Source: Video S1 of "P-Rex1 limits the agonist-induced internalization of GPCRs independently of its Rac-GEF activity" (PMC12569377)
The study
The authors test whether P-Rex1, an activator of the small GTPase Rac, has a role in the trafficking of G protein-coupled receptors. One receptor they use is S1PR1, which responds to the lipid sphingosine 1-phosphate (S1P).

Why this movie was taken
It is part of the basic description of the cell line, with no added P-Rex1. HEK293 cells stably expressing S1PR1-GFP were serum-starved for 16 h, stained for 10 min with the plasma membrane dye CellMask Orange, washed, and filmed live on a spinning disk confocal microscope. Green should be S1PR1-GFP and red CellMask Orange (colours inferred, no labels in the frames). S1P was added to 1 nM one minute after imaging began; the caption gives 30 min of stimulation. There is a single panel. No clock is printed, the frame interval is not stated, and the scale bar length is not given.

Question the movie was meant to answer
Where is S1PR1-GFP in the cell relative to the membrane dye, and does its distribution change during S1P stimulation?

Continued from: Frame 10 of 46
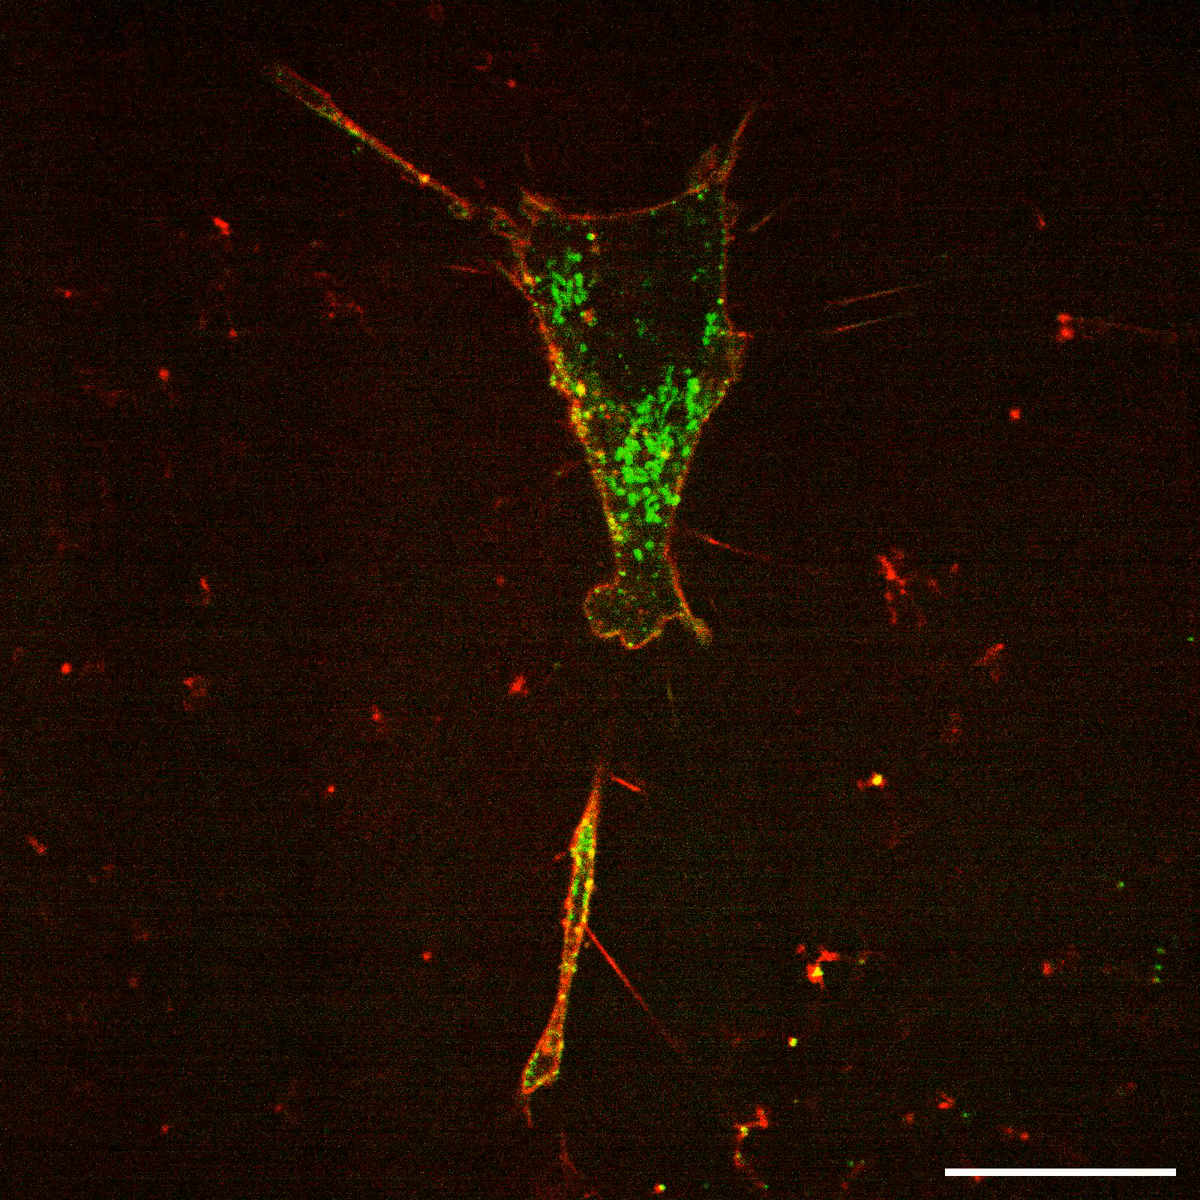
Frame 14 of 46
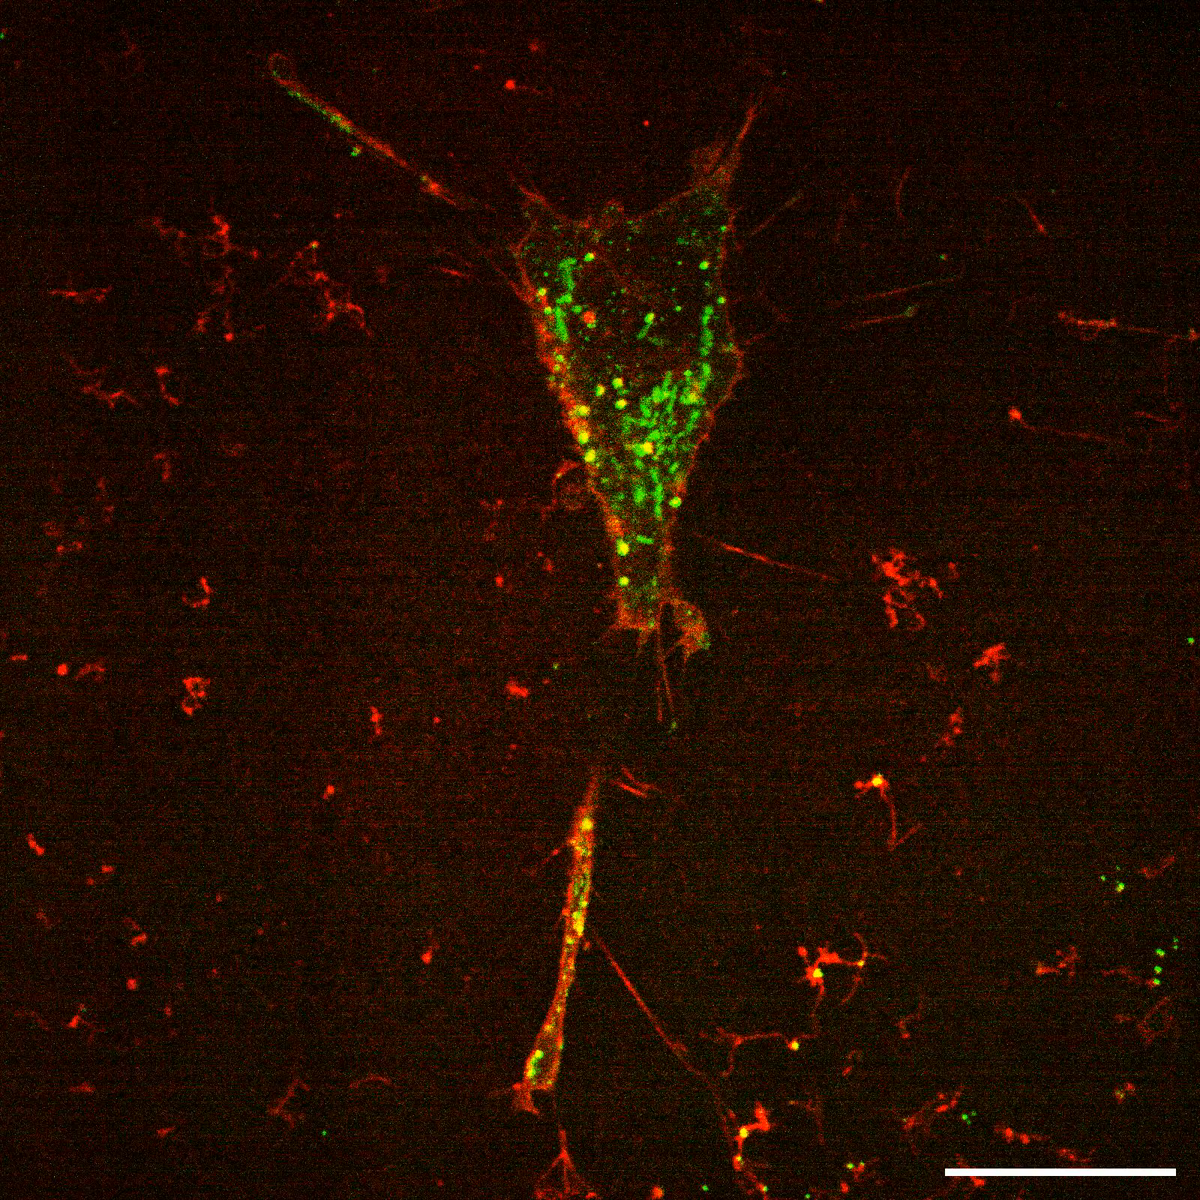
S1PR1-GFP is now leaving the surface and accumulating with dyed membrane in endosomes, the first convincing net uptake in this movie. Small dual-labelled spots along one flank give way to larger, rounder, brighter vesicles that also appear in the narrow neck, beside the store and within it, roughly doubling those resolved inside the cell since S1P was added. Several persist over successive frames, so they are unlikely to be passing folds. Receptor and dyed membrane probably entered together, and early endosomes may be fusing.

Over the same few frames the outline loses about two fifths of its receptor relative to CellMask. The decline is steady while the plane wanders, so focus alone does not explain it, and the ratio was stable before addition. At probably about five minutes of S1P, this favours agonist-driven endocytosis. In HEK293 cells given far more S1P, S1P1 meets Rab5, an early endosome protein, at 3 to 15 min [PMC6294635].

The older dye-poor store persists as looser, aligned rods, perhaps along microtubules. The blebbed end has become a narrow, spiky edge with thin fibres, while its spur spreads into a ruffle-like flap. Actin-driven protrusion, retraction and the lower plane could all contribute.

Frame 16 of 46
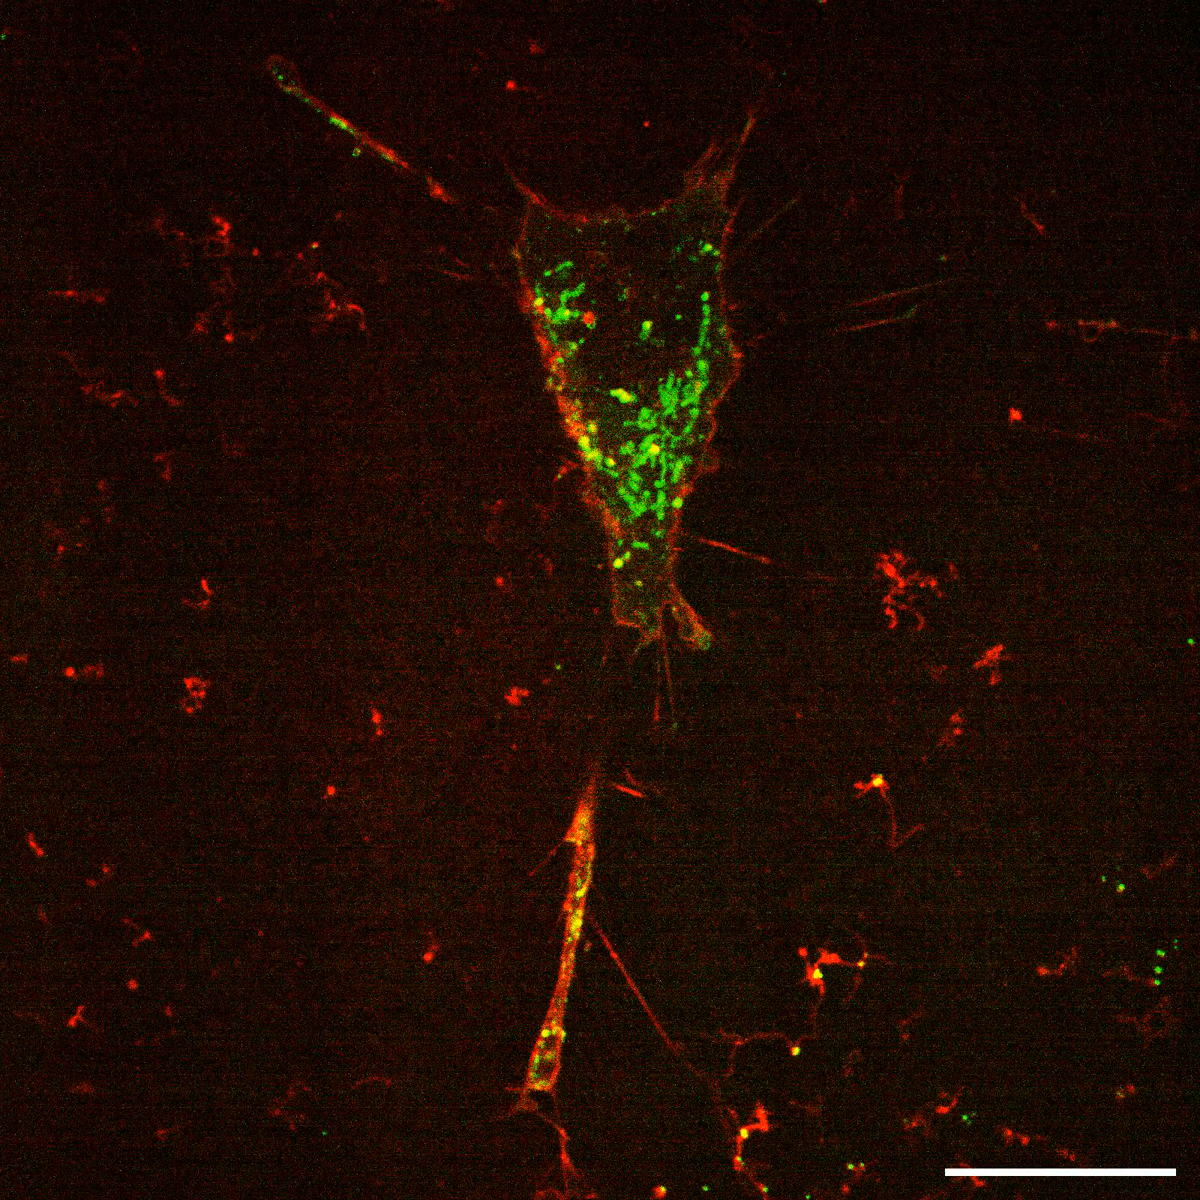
Endosomes carrying both S1PR1-GFP and CellMask are clustering and probably fusing. Beside the store, several separate dual-labelled vesicles drew together and then became one elongated body, now too close-packed to resolve. Fusion would explain fewer, larger endosomes, but tethering would look the same here. Similar vesicles along the dye-rich flank now form a chain reaching inward, and one in the neck lies nearer the store, consistent with microtubule-based inward transport. S1P has probably been present for six to seven minutes. The outline now holds about half its starting receptor relative to dye, so the surface loss has gone a little further while the number of resolved endosomes has not risen.

The dye-poor receptor store now looks more branched and continuous, and most of it still excludes CellMask, so the two pools have not mixed broadly.

The upper edge has smoothed into a concave arc strung between its corners, as expected of a margin under actomyosin tension between adhesions. The flap at the narrow end has slimmed. A slight upward focus shift probably explains the lost small receptor spots and dimmer substrate strands.

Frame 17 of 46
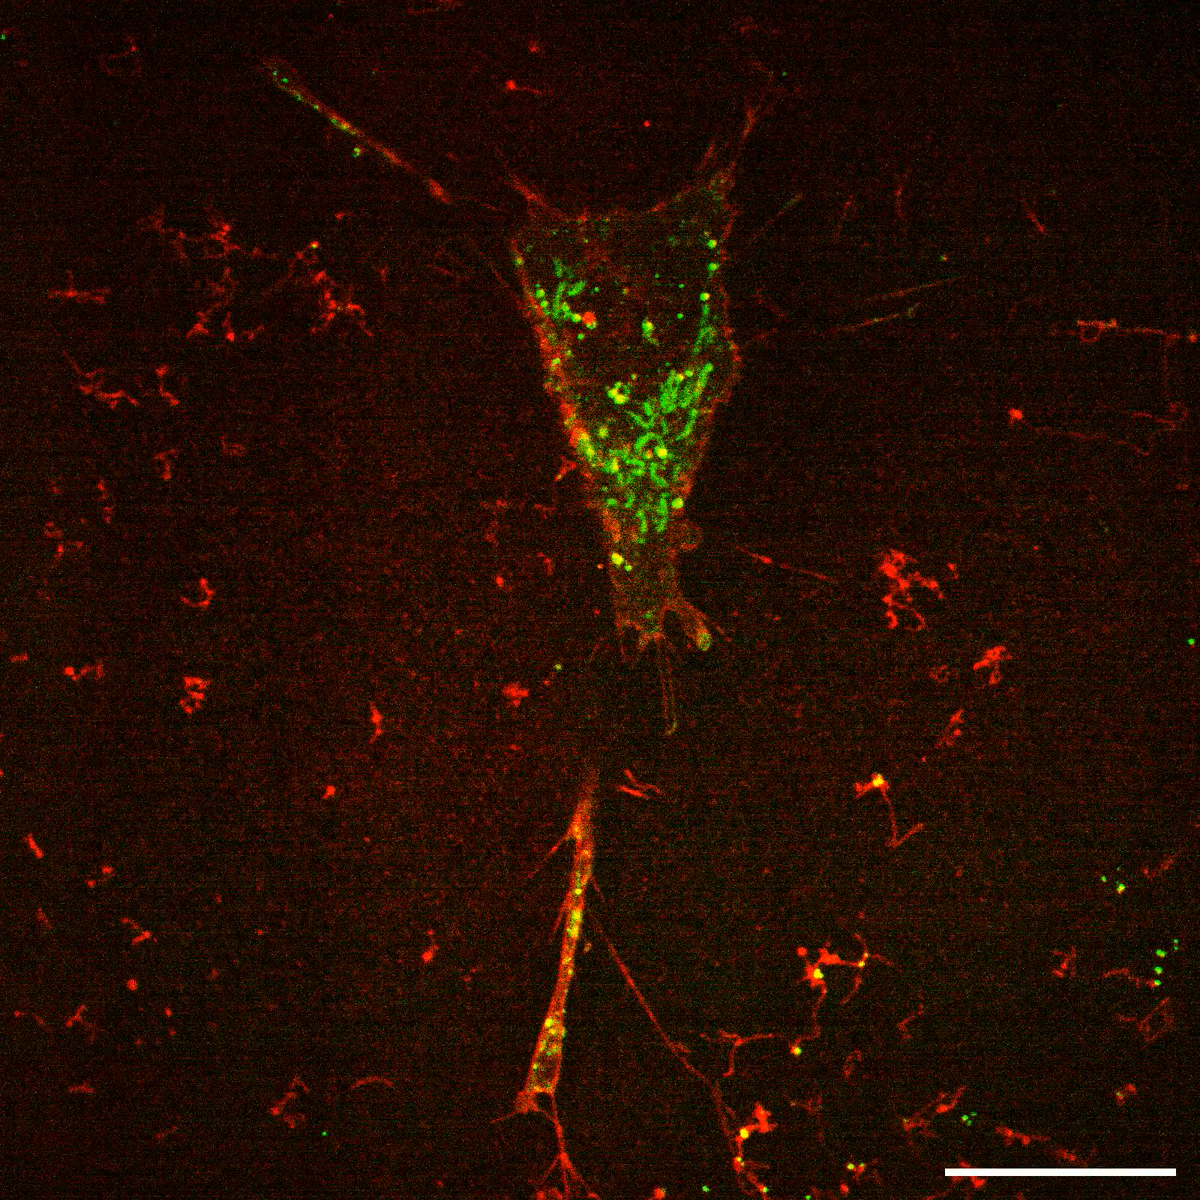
The endosomes carrying receptor and dyed membrane are still dynamic, and the cluster beside the store now argues against my earlier leaning toward completed fusion. Its elongated body has opened into a small, uneven ring of bright lobes, so the vesicles were more likely tethered. A swollen endosome with receptor along its limiting membrane could look similar. Other dual-labelled endosomes remain in the neck, in the store and along the dye-rich flank, with no clear rise in number to indicate a further wave of uptake.

The dye-poor store resolves into separate curved rods, so its branched look was probably crowding rather than a continuous network. Most of it still excludes CellMask.

A small, rounded lobe carrying faint receptor and dye has appeared on the neck, probably a new bleb, suggesting that cortical pressure persists. The plane has dropped again, bringing substrate strands into focus, so the fainter outline cannot be read as surface receptor loss.

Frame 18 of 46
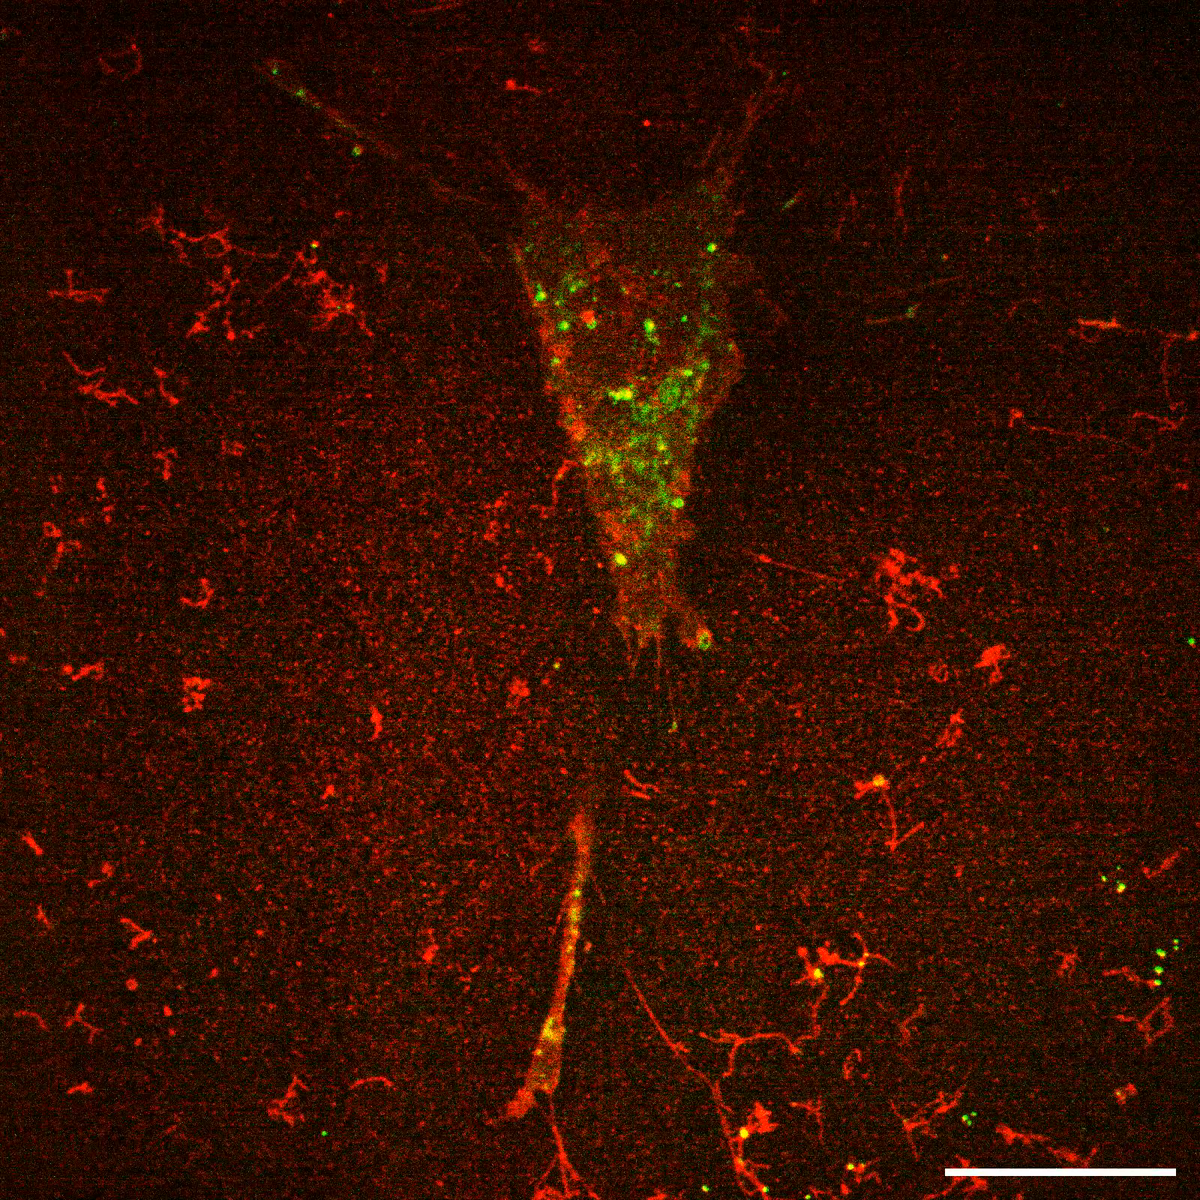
The optical plane has dropped onto the cell's underside, so this interval shows the ventral surface more than new S1PR1 trafficking. Fine dye specks on the coverslip sharpen, ventral membrane adds haze across the body, and the dye-poor receptor rods blur. The rods therefore probably lie higher in the cytoplasm; their dimming is not evidence of receptor loss or degradation.

Several endosomes carrying receptor and CellMask stay bright, including those in the neck and at the flank, so at least part of this pool probably sits near the ventral membrane. The ring beside the store now appears as a short bar of lobes, which fits tethered vesicles shifting against each other, though a lower slice through one swollen endosome remains possible.

A thin, receptor-poor skirt along the upper flank is probably a flat lamella against the substrate, perhaps only now in view. The neck bleb is reduced to a low bump, having either retracted or been left above the plane.

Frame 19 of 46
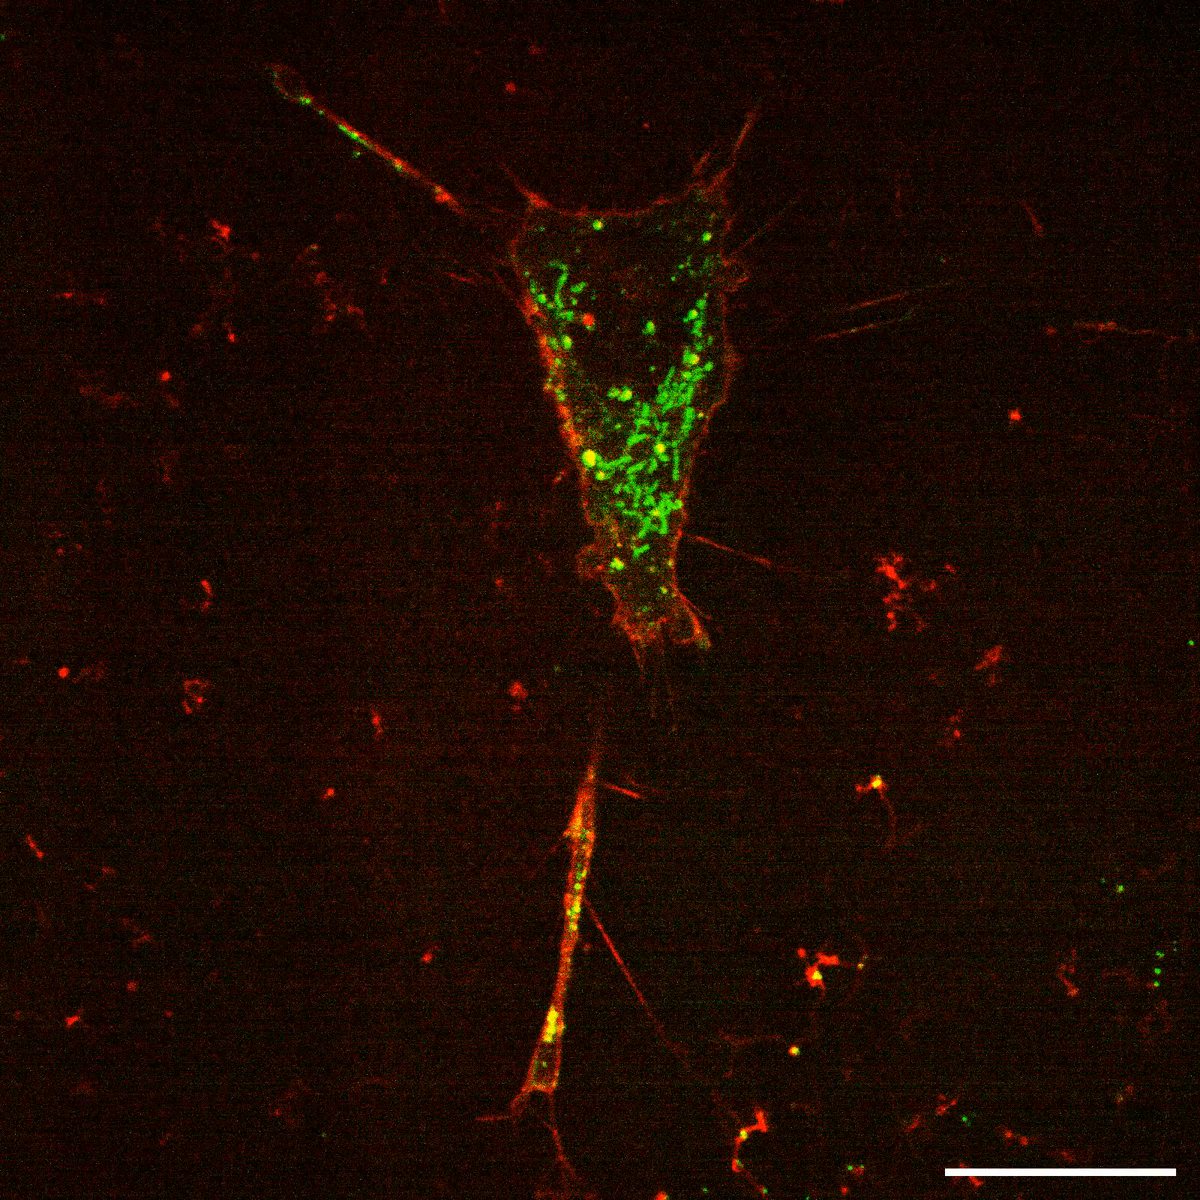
S1PR1-GFP's dye-poor store was intact all along: its dense rods reappear sharply as the plane rises, confirming that they lie above the ventral membrane and were not lost or degraded. Most still exclude CellMask, so they remain distinct from recently internalised membrane. Their separate, worm-like shapes fit tubular endosomes or lysosomes, but also resemble mitochondria, so their identity needs a marker.

With the cell outline sharp again, its rim carries mostly CellMask and little S1PR1-GFP, about half the receptor relative to dye seen at baseline. Receptor in shed material on the substrate has not dimmed appreciably by now, so bleaching is unlikely to be the main cause. At probably about nine minutes of S1P, this strengthens the case for surface receptor loss. Bright dual-labelled endosomes beside the store, within it and in the neck fit receptor uptake; one beside the store is especially large, perhaps through fusion or simply better focus. The distal process shows the same change on its own, its receptor now gathered in dual-labelled clusters rather than spread along its edge.

The earlier neck bleb has gone, leaving a smooth margin, while a new lobe swells from the opposite side of the neck, so cortical pressure is being released at successive sites. The distal process now tapers farther toward the body, reviving the possibility of an arched connection.

